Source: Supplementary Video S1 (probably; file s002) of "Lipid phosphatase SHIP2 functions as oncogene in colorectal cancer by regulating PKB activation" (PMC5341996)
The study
The authors measure SHIP2 in patient tissue and use inhibitors or stable shRNA knockdown in human colorectal cancer cell lines to test what SHIP2 does in survival, migration, invasion and adhesion.

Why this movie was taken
It is one of four time-lapse movies of HCT116 and CACO-2 cells, each line as non-target shRNA control and SHIP2 knockdown. Main text and supplement disagree on which line is in S1–S2; the main text says HCT116. Whether this file is control or knockdown is not labelled; file order suggests control. Cells were grown around a circular barrier on a coated coverslip (fibronectin in the methods, gelatin in a figure legend); the barrier was then removed, leaving a cell-free area. Medium contained 10% FCS. Single panel, greyscale transmitted light, no fluorescent marker. One image every 12 min for 24 h (121 frames). No printed clock or scale bar; scale unknown.

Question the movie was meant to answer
How do these cells move, individually and as a sheet, once the barrier is gone, for comparison between control and SHIP2 knockdown?

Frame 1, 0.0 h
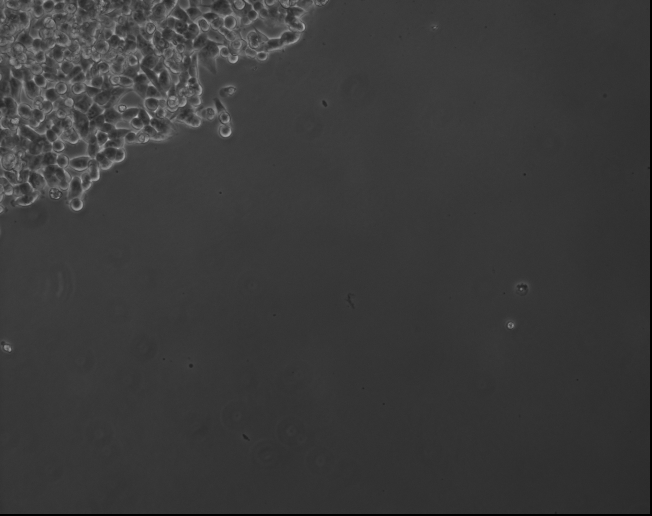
These are human colorectal carcinoma cells, probably HCT116 and probably the control line, forming a crowded epithelial colony that has just been given free, matrix-coated surface. In epithelia generally, cells at such an edge lose contact on one side, spread, and push out Rac- and actin-driven lamellipodia that grip the matrix through integrins, while cadherin junctions decide how far followers are pulled along as a sheet or cells leave singly. PI3K, which serum can stimulate, makes PI(3,4,5)P3 at the membrane. SHIP2 removes its 5-phosphate to give PI(3,4)P2, a lipid that recruits lamellipodin and other actin regulators, so losing SHIP2 could alter both protrusion and adhesion. Comparing migration with the knockdown tests this.

At the start the colony is dense but not a smooth monolayer: polygonal and spindle-shaped cells are packed among rounded, phase-bright ones, with small gaps between them. The rounded cells may be in mitosis, loosely attached or dying; one frame cannot separate these. Most margin cells are compact and rounded, with few broad lamellipodia, although a few already taper outward. A small group sits just beyond the edge, perhaps displaced when the barrier was lifted. The margin therefore looks largely unpolarised, and the space ahead is almost empty of cells.

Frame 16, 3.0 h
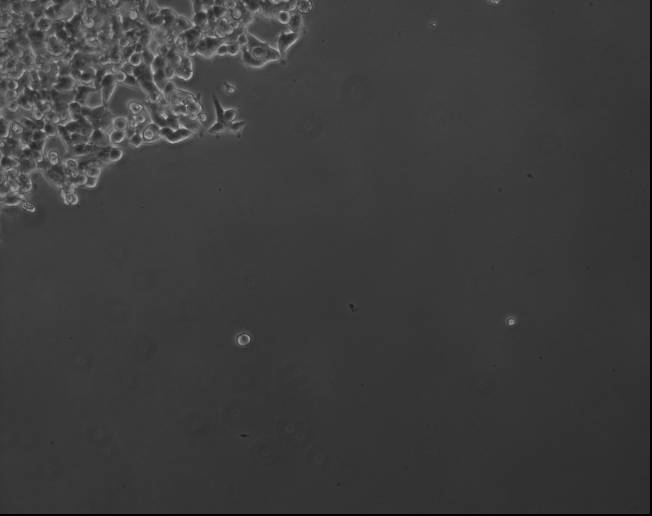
The cells are mostly re-gripping the matrix and rearranging, and the sheet is not yet advancing: the colony's area changes by only about 1%. Two places respond clearly. In the small detached group, beaded, rounded cells flatten between about 1 and 2 h into angular cells with pointed protrusions. At the upper margin, a cell beside a gap spreads from about 1.6 h into a broad, flat body with a bowed free edge. Integrin adhesion and actin assembly probably drive both. The detached group's protrusions point several ways and it barely moves, so its cells are attached without a shared front-rear axis.

Within the colony, cell-free gaps widen behind the margin, and the cells bordering them become stretched, with straight or smoothly curved edges. That suggests actomyosin tension carried through cell-cell junctions, although local loosening or rounding of cells could also open gaps. Some margin cells elongate, but others stay in rounded clusters, and the outline gains ground only locally.

A two-lobed rounded body, probably a cell doublet, crosses the open area at 1.2 h at about three cell diameters per 12 min, then stops by 2.0 h and stays unspread. It drifted in and settled, so it should not be counted as migration.

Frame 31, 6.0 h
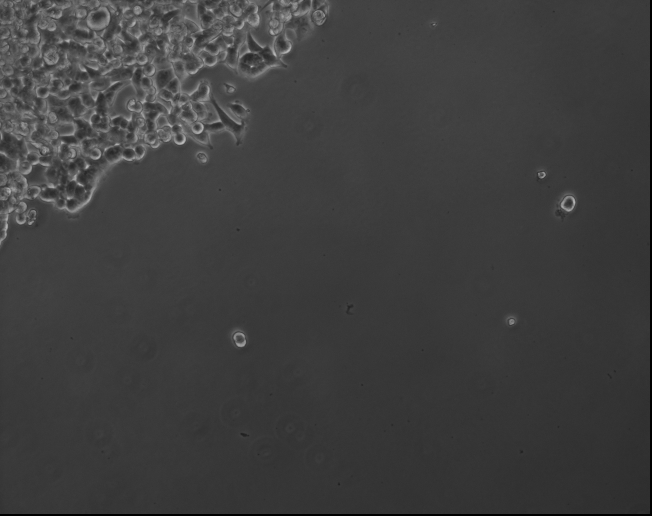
The colony is tightening into a more coherent edge and has begun to gain ground, by about three-quarters of a cell diameter averaged along the margin. Much of this comes from taking the detached group back in, filling the bay beside it, and pushing out at the far left. Behind the left-hand margin, cells close a gap that was open at 3 h, whereas a larger gap nearer the detached group persists and becomes rounder, so gap opening is not a uniform trend. From about 5 h, the beaded cells of the left-hand lobe merge into a smooth contour that joins the neighbouring margin through a concave arc. Junction-linked actomyosin tension would probably produce that shape, though a thin shared lamella could too; neither is labelled. The spread cell at the upper margin grows broader and keeps a pointed process, while rounded cells still line much of the edge between.

The detached group stays nearly in place but elongates into spindles, and colony cells reach it by about 4 h, so it is being reincorporated rather than leading an escape.

A rounded cell appears just outside the margin by 5 h, shed or settled, and does not spread. Far across the open area, another rounded cell arrives by about 5.2 h and stays where it lands, while smaller ones keep moving; drift and settling explain this better than crawling.

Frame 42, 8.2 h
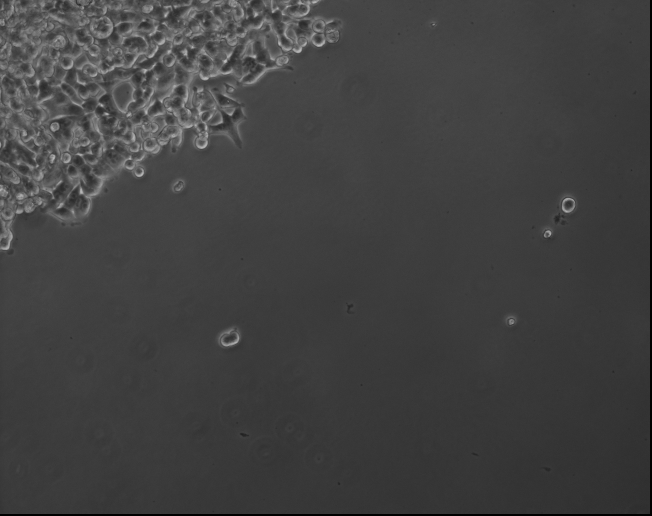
The margin slows to roughly half its previous pace, because cells take turns to spread and let go rather than moving as a sheet. The left-hand lobe's smooth contour opens into clefts from about 6.8 h, and its cells flatten and gain a little ground by 8.2 h. The earlier tightening was therefore temporary. Probably actin-driven spreading on the matrix now outweighs tension along the edge, with junctions remodelling between neighbours.

Beside the formerly detached group, a cell fans out over the matrix around 7.2 h, shrinks back, and is rounded by 8.2 h. Weak adhesion or entry into mitosis could explain that. The group itself becomes star-shaped, anchored to the colony yet barely advancing. The larger interior gap stays open as a rounded cell inside it leaves or joins its border.

The isolated body far ahead again looks clearly two-lobed from 7.0 h. It already had two lobes when it drifted in, so this is a doublet turning into view rather than a new division. The unspread cell off the margin keeps drifting until about 8.0 h.

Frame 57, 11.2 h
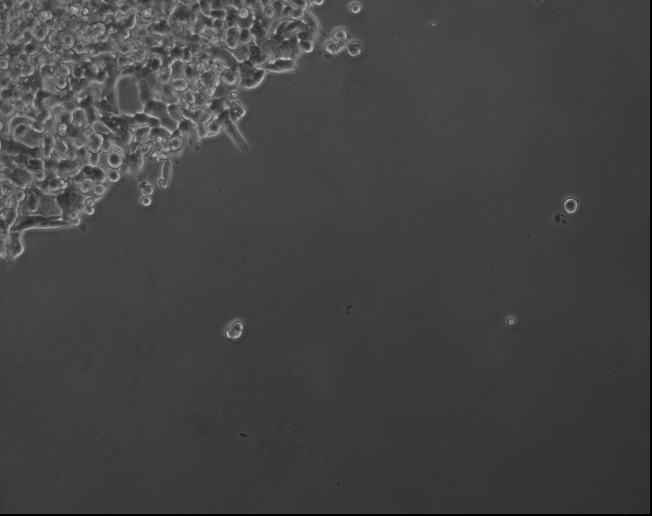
The margin is now polarising cell by cell, with some cells reaching outward and others stretching along the edge, and its middle stretch gains about a cell diameter. Beside the star-shaped group, a cell extends a straight process from about 8.8 h that reaches the unspread cell off the margin. By 10.6 h the two appear in contact and the process becomes a short, lens-shaped body, so its reach is partly given back. Next to it, a rounded pair comes off the margin by 10.4 h; one of its cells puts out short processes by 10.8 h, so it can still grip. The star itself resolves into parallel outward processes but barely advances, suggesting actin-driven extension without enough traction or junction release to move the cell bodies.

The left-hand lobe's cells instead draw into long spindles parallel to the border, and cells beneath the persistent, enlarging interior gap align similarly. Tension through junctions probably drives both.

At the upper margin, a cluster of rounded cells with a thin, spread cell among them is clear of the edge by 9.8 h. That spread cell leaves both shedding and active separation possible. In the far doublet, both cells are separate spheres by 9.4 h; at 9.6 h one is replaced by two smaller bodies while the other stays whole, so it probably divided. The group then compacts and remains unspread.

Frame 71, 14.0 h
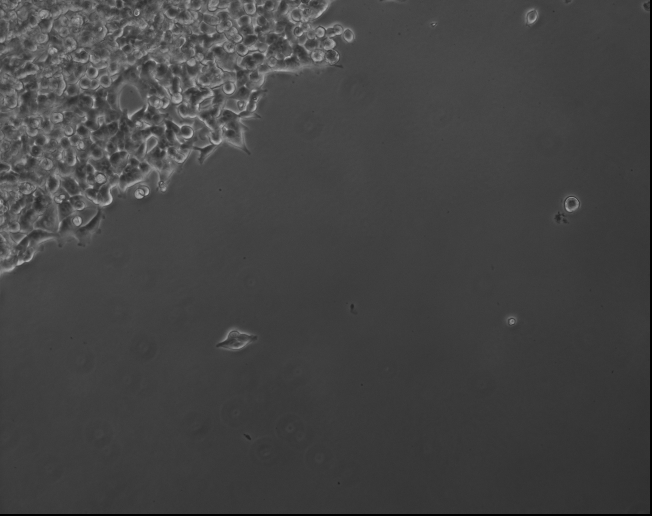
The colony edge is now gaining ground more evenly, because protrusion at several places is followed by cell bodies. In the left-hand lobe, the spindles lying along the border flatten into a thin fringe by about 12.2 h, then a broad lamella with a ragged outer edge by 14.0 h. Probably Rac- and actin-driven spreading is overcoming border tension there. At the star, outer tips stay nearly fixed while bodies fill in behind as broad triangles, suggesting the tips now bear traction. Between these sites the margin catches up with the rounded pair it had released.

The upper cluster's spread cell reaches back toward the colony around 12 h, and the cluster touches the margin again by about 12.6 h, so cells there come loose without being lost. The interior gap becomes smaller and rounder.

The far group stays lobed until 12.6 h, sprouts points by 13.0 h and is bipolar by 14.0 h, showing viable, adherent cells that spread without colony contact, but hardly travel. A slender cell enters beyond the upper margin by 12.2 h, then shortens; its origin is unseen.

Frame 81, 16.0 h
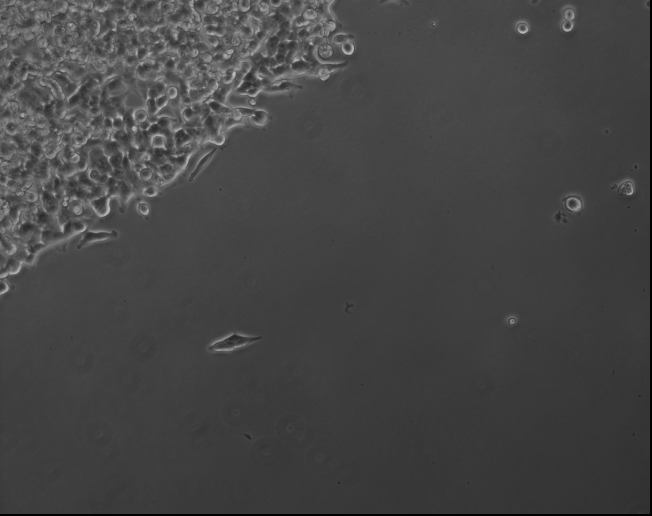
The margin is breaking its broad protrusions into single spindle cells while the colony as a whole still gains about half a cell diameter. The left-hand lobe's lamella narrows by 14.4 h into a cell lying along the border, which looks separate from the colony by 16.0 h, leaving a smooth contour behind. Beside the star, another spindle separates, re-contacts the edge by 15.0 h, then lies almost free beside it. Junction disassembly plus actomyosin contraction probably drives this; thin, unseen contacts could remain.

The star's outer tips are gone by 15.4 h, and its outermost cell has drawn up into a rounded body by 16.0 h, so traction there was temporary. Nearby, other cells fan or taper outward, so protrusion shifts along the edge. The front can keep moving because different cells hold it in turn.

Cells narrow the interior gap until thin, stretched cell material almost fills it by 16.0 h. Spreading across it probably contributes more than a purse-string pull.

The far bipolar pair flattens and lengthens without travelling much: better adhesion, but no dominant front. Newly arrived rounded cells at the far side probably drifted in.

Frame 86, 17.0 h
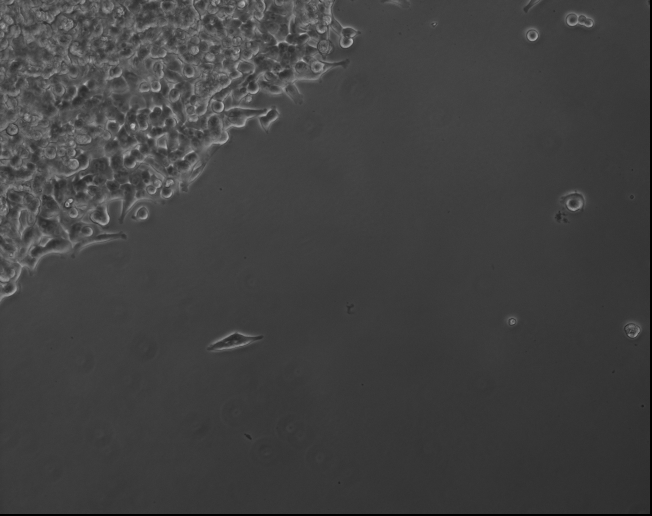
The edge is recapturing spindles it seemed to release, while another cell comes loose nearby, so separation here is reversible but keeps recurring. In the left-hand lobe, neighbours spread beneath the detached spindle and meet its rear by about 16.6 h; its outer tip advances slightly, and the smooth contour breaks into angular, flattened cells. The spindle beside the former star is joined to the margin through thin spread material by 17.0 h. For these two cells the apparent breakup at 16.0 h was short-lived. Probably renewed actin-driven spreading restored contact, but whether cadherin junctions reformed cannot be seen.

At the former star, the outermost cell, rounded at 16.0 h, fans out into an angular cell by 16.6 h and is left almost free beyond a tapering neighbour. In the middle margin, between the left-hand lobe and the former star, a cell sends a long taper outward beside the still-unspread cell. Thin cell material further covers the interior gap.

The far bipolar pair stays put. A rounded cell on the far side develops an angular skirt, suggesting matrix adhesion and early spreading. Another, still round, moves about nine cell diameters in one hour, far faster than plausible crawling; it is probably drifting or rolling.

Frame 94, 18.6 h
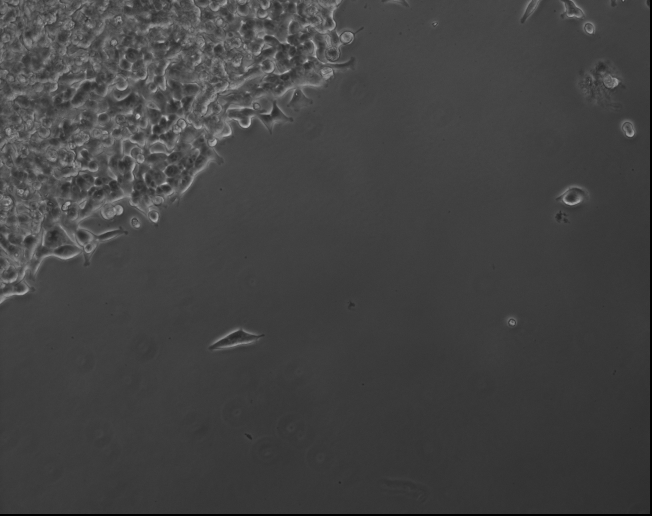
The colony is gaining anchored cells at its edge while each loses reach elsewhere, so the front advances by only about a third of a cell diameter. In the middle margin, the long-unspread cell meets the edge by about 18.0 h and becomes a tapered body tethered to it, while the long process beside it is gone by 18.4 h. Contact may have helped it grip, but adhesion could equally have matured first. Next to it, the spindle recaptured beside the former star has merged with cells stretched along the border, which send out a point. Farther up, the cell that had come loose from the former star spreads into a multi-pointed shape and meets its neighbour by 18.2 h, consistent with renewed integrin-based spreading.

In the left-hand lobe, the spindle's tip holds its ground as its body shortens and cells behind it pull into narrow, linked shapes, suggesting contraction against a fixed tip. A nearby compact, bright cell rounds at 18.4 h and is lobed by 18.6 h, when a small bright body also lies beside it. Division, blebbing or an overlapping neighbour could explain this.

Far out, the skirted cell flattens and a doublet elongates, while the bipolar pair stays put. The fast round cell leaves the field by 18.0 h, supporting drift.

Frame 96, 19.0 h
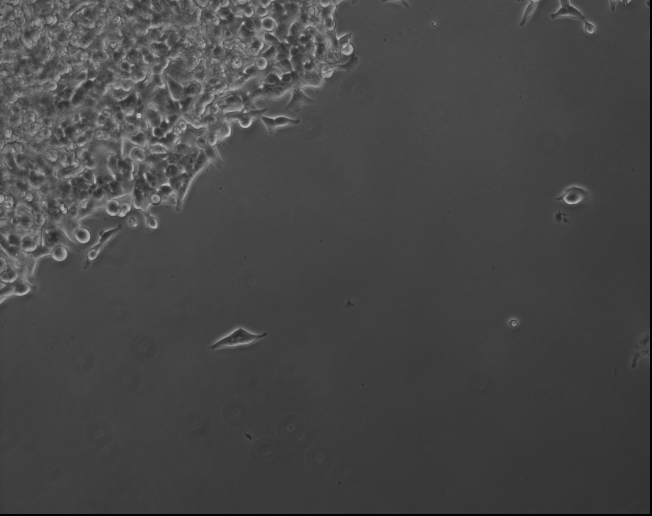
Two flattened cells in the left-hand lobe have let go of most of their spread area and rounded up, probably to divide. Both begin swelling into bright bodies by 18.8 h and are large, smooth spheres by 19.0 h. In mitosis generally, cells dismantle focal adhesions (PMC9106588) and stiffen their cortex while osmotic pressure rises (PMC7423972), which fits this speed; detachment before death is possible, but neither cell blebs. Neither has visibly divided yet.

Their rounding removes the spread material that linked the outer spindle and its small bright partner to the lobe. Those two swing parallel to the border and look separate, so ground is lost through neighbours rounding as well as through contraction.

The nearby lobed body now shows one large sphere beside smaller, unequal ones, which fits two like-sized daughters poorly. Farther up, the multi-pointed cell narrows to a spindle, almost free again, while the stretched border cells sharpen their outward tip.

Far out, the bipolar pair and skirted cell stay anchored, whereas an unspread cell vanishes by 18.8 h, consistent with drift.

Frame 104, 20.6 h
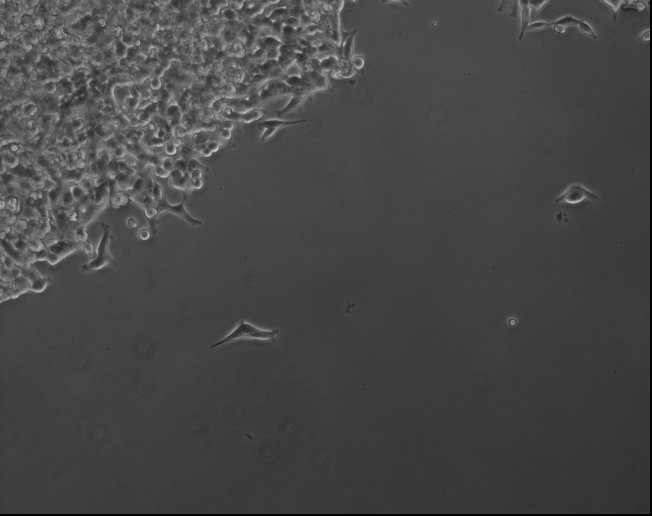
The cells continue to trade adhesion locally, yet the outline still gains about 0.4 of a cell diameter. The two mitosis-like spheres in the left-hand lobe persist for most of an hour. The lower becomes two-lobed around 19.8-20.0 h and flattens by 20.4 h; the upper elongates from 20.0 h, is a narrow bright body at 20.4 h and two pale lobes by 20.6 h. This fits division better than death, with the lower pair respreading first, though crowding hides the daughters. The outer spindle and its partner flatten into one multi-pointed body, contract, then lengthen away from the colony, still at nearly the same place.

In the middle margin, the cells stretched along the border collapse after 19.2 h, leaving rounded clusters by 20.4 h, while a cell at their outer end extends a Y-shaped process outward. Loss of border tension may have freed it to protrude. The tapered body tethered nearby lets go by 19.6 h and rounds, so its grip was temporary.

Inside the colony, cells draw apart close to where the earlier gap closed, and a polygonal cell-free gap stands open by 19.4 h.

Far out, the bipolar pair forks at one end and the skirted cell becomes angular; both stay put. Solitary cells can therefore spread, but without a dominant front they barely travel.

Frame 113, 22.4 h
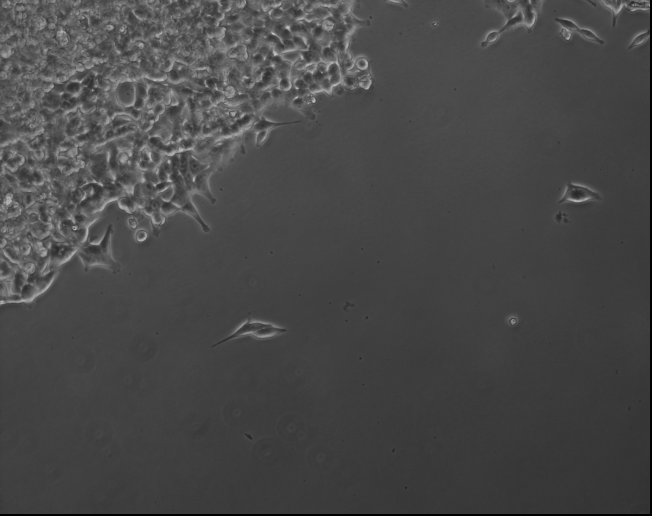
The margin is in a spreading phase again, gaining about half a cell diameter as cell bodies fill in behind tips that barely advance. Beside the Y-shaped cell, the rounded clusters flatten from about 21.2 h and by 22.4 h form dark, angular cells with concave free edges and several outward points. The Y-shaped cell's tip gains only a little ground as its neighbours spread beside it. Probably new integrin adhesions pin the points while actomyosin tension bows the edges between them.

In the left-hand lobe, a round body, probably a daughter of the upper divided cell, settles against the outer spindle by 21.0 h. The spindle then looks like one broad triangular cell and touches the colony again by about 21.6 h, while the border behind it tightens into a smooth arc. Farther up, thin spread material meets the forked spindle's rear as its outer tip retracts slightly: recapture again, not escape.

The reopened interior gap loses the rounded cell lying in it by 21.4 h and becomes oval, within about a cell diameter of where the earlier gap closed, so closure there is not permanent.

Far out, the bipolar pair resolves into two overlapping spindles but stays put. Cells at the upper far side stretch toward open surface, about one cell length.

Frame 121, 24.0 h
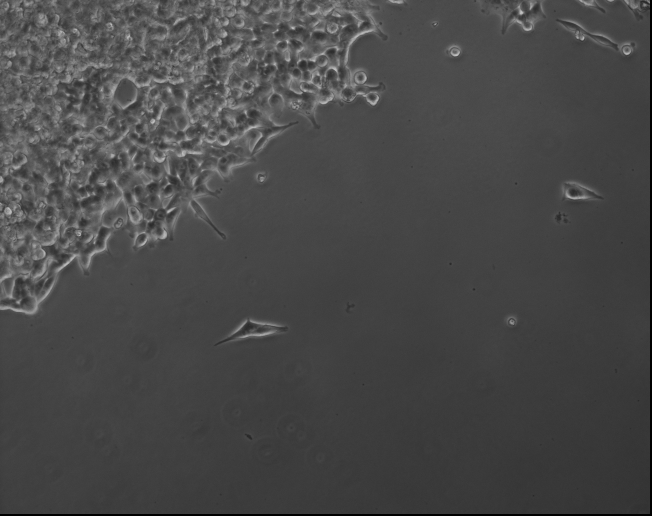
The colony ends the day by catching up with its outliers, at its fastest pace of the day: about 0.6 of a cell diameter in 1.6 h. In the left-hand lobe, cells behind the triangular body fill the bay beneath the smooth arc, mostly between 23.4 and 23.8 h, while that body pulls in its processes and joins an angular border. Probably follower-cell spreading overcame arc tension. In the middle margin, the Y-shaped cell's tip gains about a cell diameter as the cell narrows into a spindle with a thin rear link, and its rounded neighbour tapers toward the margin. In contrast, the upper margin bows into a smooth arc between two protruding ends, consistent with tension between anchored cells.

A cell at the upper far-side cluster rounds, separates by about 23.0 h and travels roughly three diameters, steadily and sometimes tapered. This looks more like single-cell crawling than drift, though weak attachment could contribute, and it outpaces the colony front severalfold. The far spindle pair and skirted cell stay put.

Overall, reversible adhesion and recapture favour patchy, cohesive advance; without the matched knockdown, SHIP2's role cannot be judged from this movie alone.

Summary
These colorectal carcinoma cells close open space by cycling between matrix adhesion, spreading, contraction and release, while neighbours restrain or recapture them. From 0 to 3 h the cells regripped and the colony hardly grew; by 6 h the detached group had been taken back in. From about 7 h, individual cells spread and retracted; by 14 h, bodies were filling in behind protrusions. At 16 h, spindles seemed to leave; by 17 h two were recaptured, although a third cell had come loose and touched a neighbour again only about 18 h. Two margin cells rounded at 19 h and by 20.6 h had lobed or flattened, probably through division. Spreading resumed by 22.4 h, and followers filled a bay by 23.8 h.

The margin gained roughly five rounded-cell diameters on average, nearly all after 3 h, and the colony's area in view grew by about 80%. The pace was slowest over several hours at 6–8 h and fastest after 22.4 h. Actin protrusion, integrin adhesion and junction-linked actomyosin tension probably drive the cycle; none is labelled. Solitary cells spread but mostly stayed put.

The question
Partly answered. After a lag of about 3 h, the sheet moves as a loosely cohesive, irregular front that advances through every later interval, but different cells take turns at its edge, with no lasting leaders. Individual cells extend, retract, briefly separate and are recaptured (16.0–18.2 h). Solitary cells spread late and barely translocate (14.0–24.0 h), apart from one probable crawler after 23.0 h. Drifting rounded cells should be excluded from tracking.

This movie alone does not show what SHIP2 does. Its sibling, s003, has the same crowded, irregular cells and is probably the matched knockdown; its front moved about 60% as far between 3 and 24 h. That fits the authors' statement that knockdown cells migrate less, but these are single, unlabelled fields with differently shaped starting edges. The other pair's smooth-edged, cobblestone sheet suggests CACO-2, which would make this line HCT116. Without a scale, speeds remain relative.

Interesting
1. The colony interior looks more crowded and possibly multilayered by 24 h, although its area grew. Proliferation may push the front as well as crawling. Moderately sure of crowding, unsure of cause. Test: track labelled nuclei with and without a division block.

2. Lone cells remained rounded for hours before spreading: the far doublet, settled by 2 h, spread only at 13–14 h, about 3 h after one of its cells probably divided; the skirted cell, settled by 5.2 h, spread by about 17 h. Adhesion may limit dispersal, perhaps awaiting matrix deposition, integrin activation or the end of mitosis. Confident of the delay, not its cause. Test: vary fibronectin and gelatin, block integrins and image paxillin with a cell-cycle reporter.

3. A smooth oval gap stands at 24 h within about a cell diameter of where an earlier gap closed by about 16.6 h; it reopened by 19.4 h. It could be recurrent junction failure, weak local matrix or a fluid-filled lumen or dome. Confident of the site, not of the cause. Test: confocal z-stacks with E-cadherin, matrix staining and a dextran tracer.

